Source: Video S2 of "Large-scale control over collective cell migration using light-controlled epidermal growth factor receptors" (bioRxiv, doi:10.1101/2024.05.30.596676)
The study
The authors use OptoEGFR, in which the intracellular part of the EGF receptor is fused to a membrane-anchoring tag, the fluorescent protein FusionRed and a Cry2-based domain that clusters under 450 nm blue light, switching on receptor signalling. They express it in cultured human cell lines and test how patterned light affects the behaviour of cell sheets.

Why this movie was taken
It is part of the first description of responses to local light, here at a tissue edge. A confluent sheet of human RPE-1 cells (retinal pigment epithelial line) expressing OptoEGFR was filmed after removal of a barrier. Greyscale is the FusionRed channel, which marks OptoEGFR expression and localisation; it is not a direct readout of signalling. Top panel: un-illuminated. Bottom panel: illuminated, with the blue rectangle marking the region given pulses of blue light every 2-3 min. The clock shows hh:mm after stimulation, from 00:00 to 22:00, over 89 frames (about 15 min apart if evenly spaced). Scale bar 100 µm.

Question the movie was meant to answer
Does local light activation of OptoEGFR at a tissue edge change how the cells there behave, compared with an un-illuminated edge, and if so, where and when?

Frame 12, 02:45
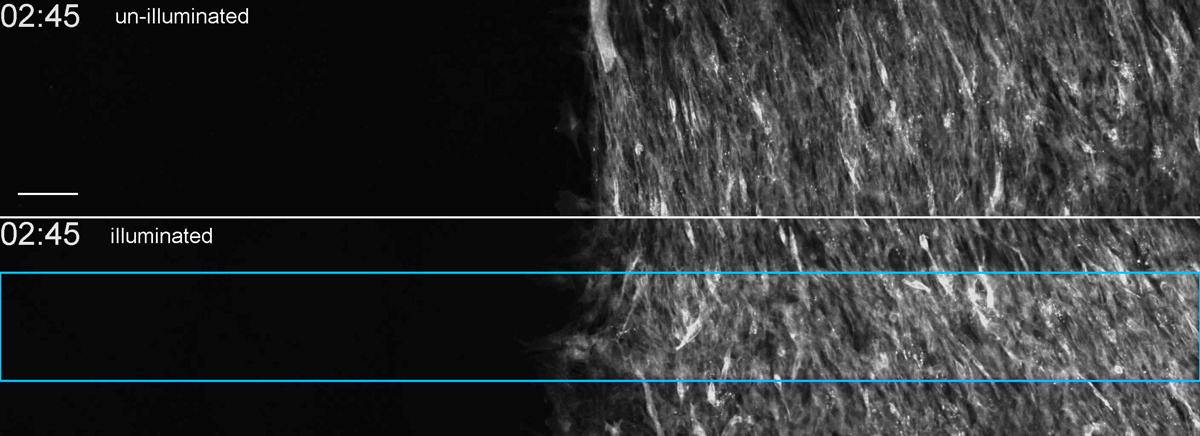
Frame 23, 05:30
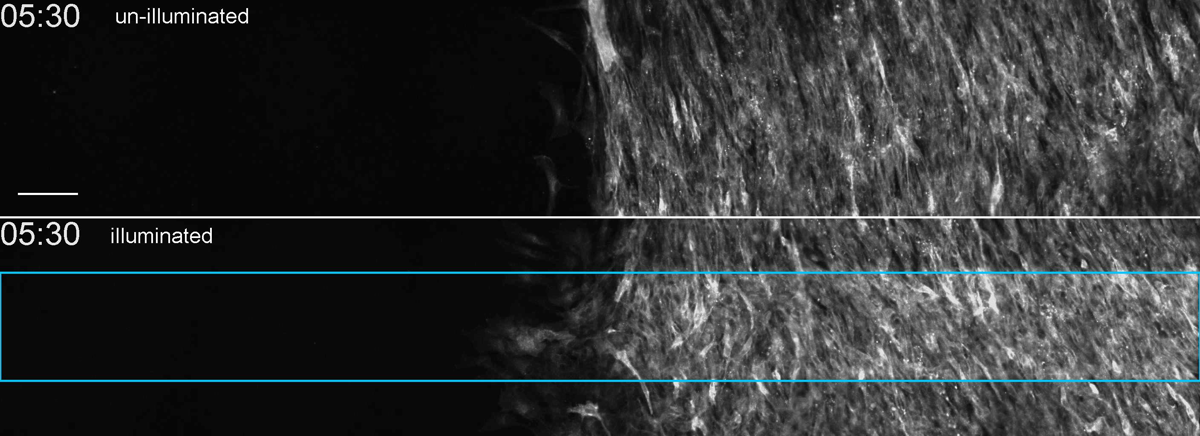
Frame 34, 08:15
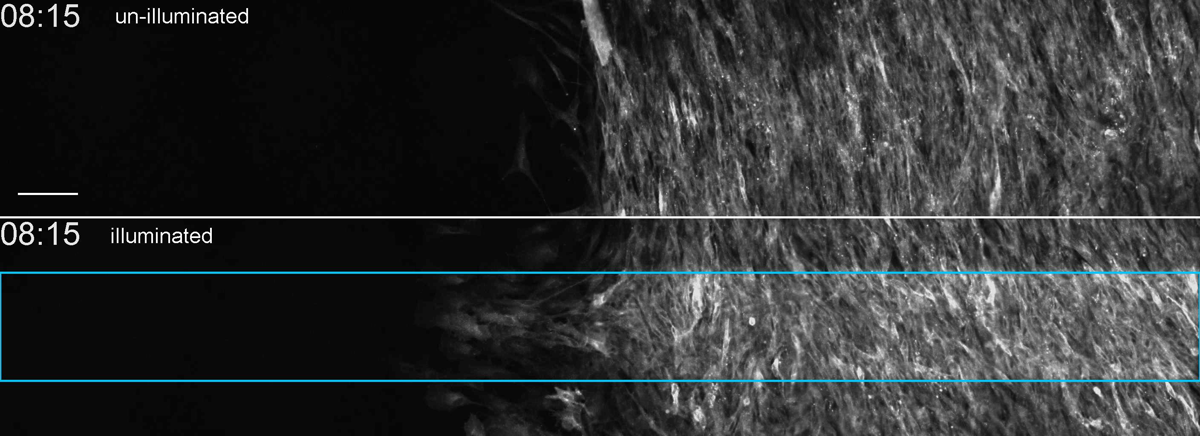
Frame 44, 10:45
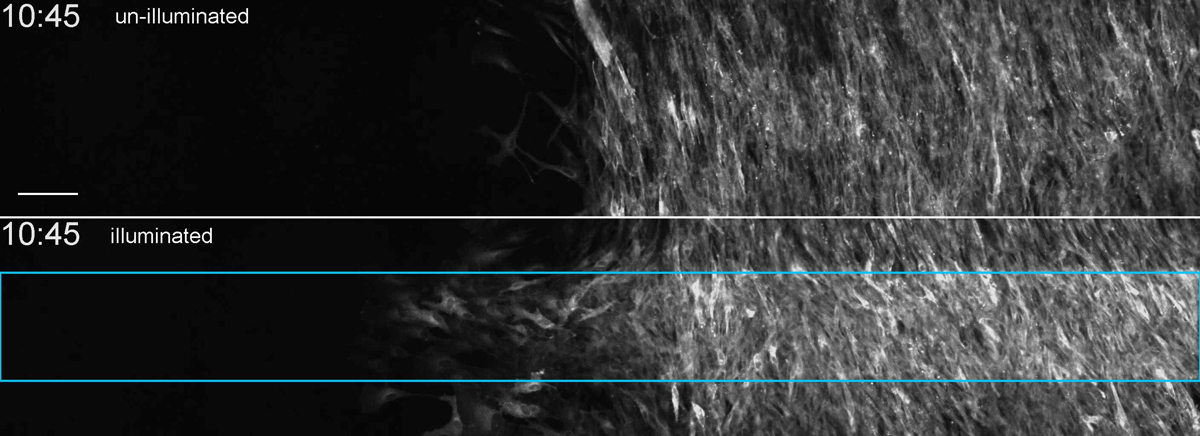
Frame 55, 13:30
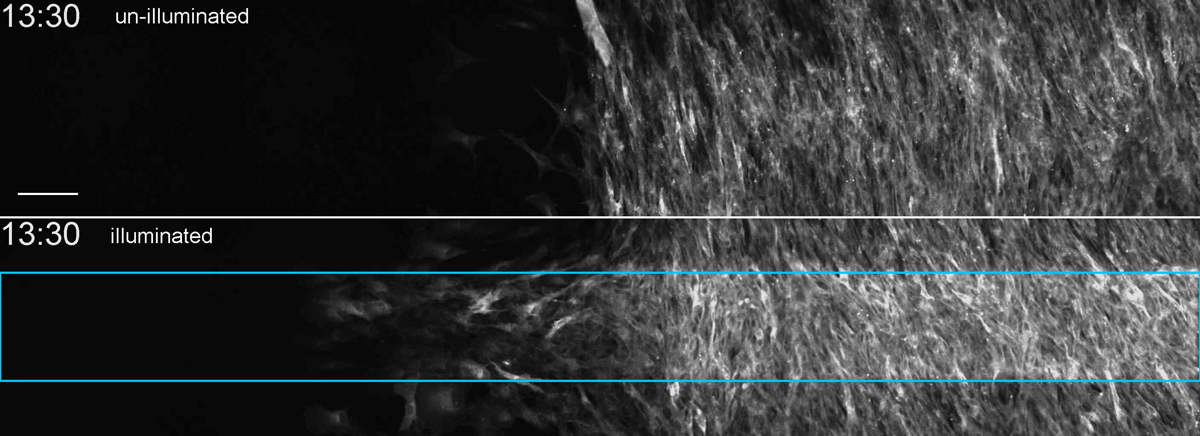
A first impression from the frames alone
Unlit cells converge on the lit strip from both sides, starting in the first hour and from as far out as the flanks can be seen. Frames: deep flank cells creep into the strip from opposite sides at about 2-4 µm per hour (notes) from the first hour, while control cells show no net drift. Movement is seen across the visible flanks, so the outer reach lies at or beyond the field edge. Knowledge: free space at a border explains outward motion, not sideways motion into tissue that is already confluent and getting denser. Inference: activated cells may pull on, attract or make room for neighbours that are not activated. The early start and the long reach are hard to explain by proliferation or by crawling into gaps. The cells move along their long axes, so the existing spindle alignment may set the track while the light sets the direction along it.

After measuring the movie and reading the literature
Unlit cells move into the lit strip
In one filmed cell sheet, cells on both sides of a strip lit to switch on a growth-factor receptor creep into it within the first two hours, an effect the paper already measures and explains for lit circles.

Two limits come first. This is one lit panel against one un-illuminated panel, and nothing in the movie tests whether the receptor causes the movement or how force reaches unlit cells. The one test I could run of the reader's alignment idea at local scale came out against it.

What is seen is clear. Behind the old edge the lit strip crosses confluent tissue with no free space beside it. Over the first 15 hours, motion along the cell axis was strip-ward in 45 of 48 window-periods in the upper flank and 48 of 48 in the lower, at a median of about 3 µm per hour; controls were near chance with median near zero. Opposite flows in one frame exclude stage drift. In the first hour 8 of 8 upper and 7 of 8 lower columns already moved inward, but the lower flank is statistically clear of its control only from the second hour. The upper flank nearly stops after 16 hours and the lower slows. The rightmost windows barely move. The visible 90 µm is too narrow to give the outer reach. Speeds vary up to twofold with frame lag, and nuclei were not tracked.

The effect is ordinary for this system. The authors measure the same convergence around lit circles, reaching hundreds of micrometres into unlit tissue, and for a 200 µm circle report movement mainly in the first ten hours. Their model is one-sided signalling at the light border through PI 3-kinase, with neighbours pulled or filling gaps. They state that edge illumination should combine outgrowth and convergence. I found inflow in the S1 circle and in two of two lit S4 tissues, and none in one unlit S4 tissue. S7 was too noisy to use. The paper does not describe or quantify convergence in this movie; Fig. 1D is labelled as outgrowth.

A slant appears unreported: the upper flank drifts away from the old edge and the lower towards it, so mean flow lies along the spindle cells' grain. Crawling towards the gap cannot explain the upper flank. But across 20 windows local flow does not follow the local pre-light axis, and the axis predicts direction hardly better than straight-in motion (14.5° against 18.2° error). In S1, flow is closer to radial than to the axis; one of six lit S7 panels shows a relation. The sideways component is weak at the shortest lag. Panel shear remains possible. I give guidance by grain 0.2 as a rule.

The deciding experiment is one strip at several angles to the grain, with nuclei tracked.

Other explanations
1. Stage drift or registration: excluded; opposite flows in the same frames. Probability <0.01.
2. Crawling into free space: would give vx towards the gap in both flanks, but top-flank vx is +0.88 [0.73, 1.49], away from it. May add near the old border. Probability 0.05 as main cause.
3. Blue-light effects without the receptor: not tested in this movie; the authors' gefitinib result argues against it. Probability 0.05.
4. Difference between two fields of view rather than light: only one panel of each here; the fit to strip geometry and S4 argue against it. Probability 0.04.
For the slant only:
5. Measurement error: added pure shifts were recovered, but the sideways component is weak or absent at lag 1. Probability 0.15.
6. Shear or rotation of the lit panel: vx is about 0 inside the strip, but one panel cannot exclude it. Probability 0.3.

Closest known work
Nearest: the source preprint 10.1101/2024.05.30.596676 (opened): same cells and receptor, convergence of unlit cells measured by PIV. Left as new: numbers for the strip in this movie, and a slant along the cell grain in 1 sheet.
PMC9474505 OptoShroom3 (opened, passages): light-driven constriction draws neighbours about 1 µm inward within the first hour; contraction, not sustained migration.
PMC9120158 (opened, passages): antiparallel endothelial streams along microgrooves; orientation is constrained by topography and no light border is used.
PMC12193095 (opened, passages): a model of elongated cells sensing electric fields, assuming best sensing with the long axis across the field; not light.

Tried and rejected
A check calibration shifted both frames of most pairs and is void; redone in checks. The empty-zone fixed-pattern test hit the search limit and says nothing. First S1 script failed, fixed in a check. Local coupling of flow to pre-light axis: not found. S7 PIV: too noisy to use for inhibitors. Not run: nuclear tracking (no nuclear label), rotated or sham strip, light-insensitive receptor, stress maps (not in these movies). Searches found no paper on light-driven convergence along a nematic axis, but they cover only openly licensed titles and abstracts.

